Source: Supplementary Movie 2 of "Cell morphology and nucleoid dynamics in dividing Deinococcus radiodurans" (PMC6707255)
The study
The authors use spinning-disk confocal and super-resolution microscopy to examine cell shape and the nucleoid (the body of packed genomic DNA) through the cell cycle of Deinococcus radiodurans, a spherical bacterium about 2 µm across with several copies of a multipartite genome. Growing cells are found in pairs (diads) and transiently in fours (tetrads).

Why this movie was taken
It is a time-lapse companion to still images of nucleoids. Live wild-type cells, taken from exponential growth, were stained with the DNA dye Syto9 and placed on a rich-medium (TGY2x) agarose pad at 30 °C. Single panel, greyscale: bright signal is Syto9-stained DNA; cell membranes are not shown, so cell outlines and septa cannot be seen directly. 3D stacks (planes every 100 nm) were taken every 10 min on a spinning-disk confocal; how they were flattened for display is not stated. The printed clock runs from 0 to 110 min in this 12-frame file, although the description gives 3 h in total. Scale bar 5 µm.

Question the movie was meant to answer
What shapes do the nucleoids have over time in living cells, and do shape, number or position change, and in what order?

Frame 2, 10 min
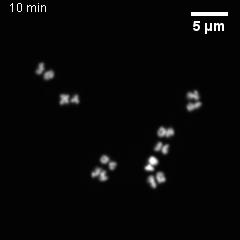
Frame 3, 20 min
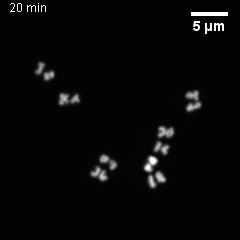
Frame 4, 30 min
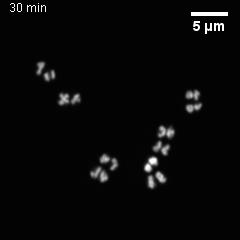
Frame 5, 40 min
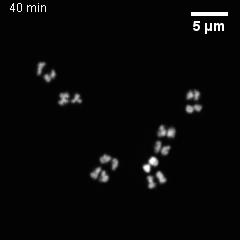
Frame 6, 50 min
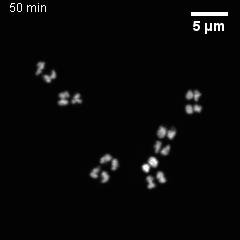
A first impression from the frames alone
The cross may be two genome shares already elongated along the next division axis while still joined. Seen: the first cross (10-40 min) resolves at 50 min into two stacked bars. Each bar runs parallel to the diad axis, at right angles to the long axis of the whole nucleoid. The second nucleoid passes through back-to-back arcs (90 min) that become stacked bars (100 min). In the far-right diad, several shares are longer along the original diad axis by 70-110 min, while signal still lies between them. Established: successive division planes alternate at right angles. Inference: each share takes up the long axis of the following generation before its tether is released, so the cross is two tethered, reoriented shares and not a separate fold. Two segregation axes would then overlap in one nucleoid. Simple flattening of each share against a new septum could give the same shape.

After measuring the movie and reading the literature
Cross-shaped bacterial DNA is two joined halves
In one pair of dividing round bacteria the cross-shaped DNA body is two still-joined daughter halves, each spread sideways, a shape the paper already describes; sideways spreading before release was seen in 11 of 18 measured halves and was not a rule in a second movie.

The tests this idea needs most, a membrane marker, unflattened 3D stacks and labelled origins, cannot be run on these files. The one repeat test that could be run, in the HU-mCherry movie, came out against a general rule.

Deinococcus cells divide in alternating perpendicular planes, so a daughter's next axis runs along the septum just formed. The first reader proposed that a cross-shaped nucleoid is two genome shares already stretched along that next axis while tied together.

The shape part is right for the far-left-centre diad. Its left cross gains a dip at 30 min and is two bars at 50 min, lying 73 and 80 degrees from the line joining them, with a bridge 72% as bright as the dimmer share. All 4 shares of this diad lie across while joined. Two blurred round blobs give no such elongation, but one unresolved blob cut in half does, so the early cross itself says nothing.

The far-right diad is weaker: 2 of 4 shares by angle, 1 of 4 also clearly elongated. One share lay along the sister line until 60 min and turned when its bridge was down to 26%; by 110 min the bridges are 7% and 19%. Over nine nucleoids 11 of 18 joined shares lie across; without the diad that prompted the idea, 7 of 14, little above the 5 expected at random. One top-left nucleoid has neither share across. Below a 20% bridge all 8 shares contributing are across.

In the HU-mCherry movie crosses recur, and one of 8 measured nucleoids has both shares across in every printed frame, but pooled joined shares are near random (24-46% across, 33% by chance). Pairing there was by hand.

The source paper already reports branched nucleoids becoming tethered double crescents or rings, aligned with the septa (Fig. 3; Movie 4), and origins occasionally at outer tips. Supplementary legends were read but not their pictures. In Staphylococcus aureus, segregation parallel to the closing septum has been argued from spatial constraint. Only the angle of each share before release is left unplotted.

My explanation (about 65%) is double crescents spreading beside a closing two-sided septum, then normal next-cycle elongation. The cause is untested. Two results fit it poorly: the lower central nucleoid and one far-left-centre share are across while the bridge is still strong, and 7 of 18 joined shares are not across. An early choice of next axis (about 10%) predicts the same direction as confinement and cannot be separated here; projection and rotation (about 20%) may explain much of the scatter.

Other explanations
(a) Next division axis adopted before release (first reader). For: 4 of 4 shares in the far-left-centre diad and both of the lower central nucleoid across while joined, above the two-disc control; oriC occasionally at outer tips of branched nucleoids. Against: 7 of 18 joined shares not across; far-right lower-right share turns late; Movie 3 near random. The next axis and the septum-parallel direction are the same line, so the movie cannot separate this from confinement. About 10%.
(b) Open rings or arcs, rotated and flattened by projection, with no preferred axis. For: 7 of 18 not across, bars at 50 min near round at 80 min, Movie 3 scatter, paper reports rotation on seconds scale and poor Z resolution. Against: 11 of 18 across and 8 of 8 shares at saddle below 0.2 in the main movie. About 20% as main cause, likely a contributor.
(c) Splitting or blur artefact. For: an unresolved disc cut in half gives AR 1.9. Against: resolved dips, AR above the two-disc control, bars visible by eye. About 5%.

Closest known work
PMC6707255, opened: nearest; same movie, same sequence from branched to tethered double crescents or rings, same alignment with septa. What is left: only the per-share angle before versus after release, here 11 of 18 across while joined and not repeated in Movie 3.
PMC7427965, opened in passages: S. aureus chromosomes segregate parallel to the closing septum, argued from spatial constraint; other organism, and divisome angles are measured rather than nucleoid-share shape.
PMC9764985, opened in passages: D. radiodurans FtsK with Syto9 time-lapse; foci move to the new perpendicular septum and then towards the next probable plane, nucleoid divides into two toroids; hourly times, no share axes.
PMC10602043, search opening only: PcdA in S. aureus plane selection; not DNA shape.

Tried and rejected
Automatic component counting: merges and splits neighbours, used only for positions. Frames 1-3 of the upper far-right nucleoid dropped because the split jumped to its neighbour (sister axis 109-117 degrees). Halves with saddle near 1 rejected as evidence because a cut disc gives AR 1.9. Lower-left cluster viewed but not paired. Hand-set pairs in Movie 3 may include rod halves or arms of one share, so its result weakens the rule without disproving it. Earlier wording that the central diads elongate only after the bridge is lost was dropped: the lower one is already across and AR 1.8-2.0 at saddle 0.47-0.32.

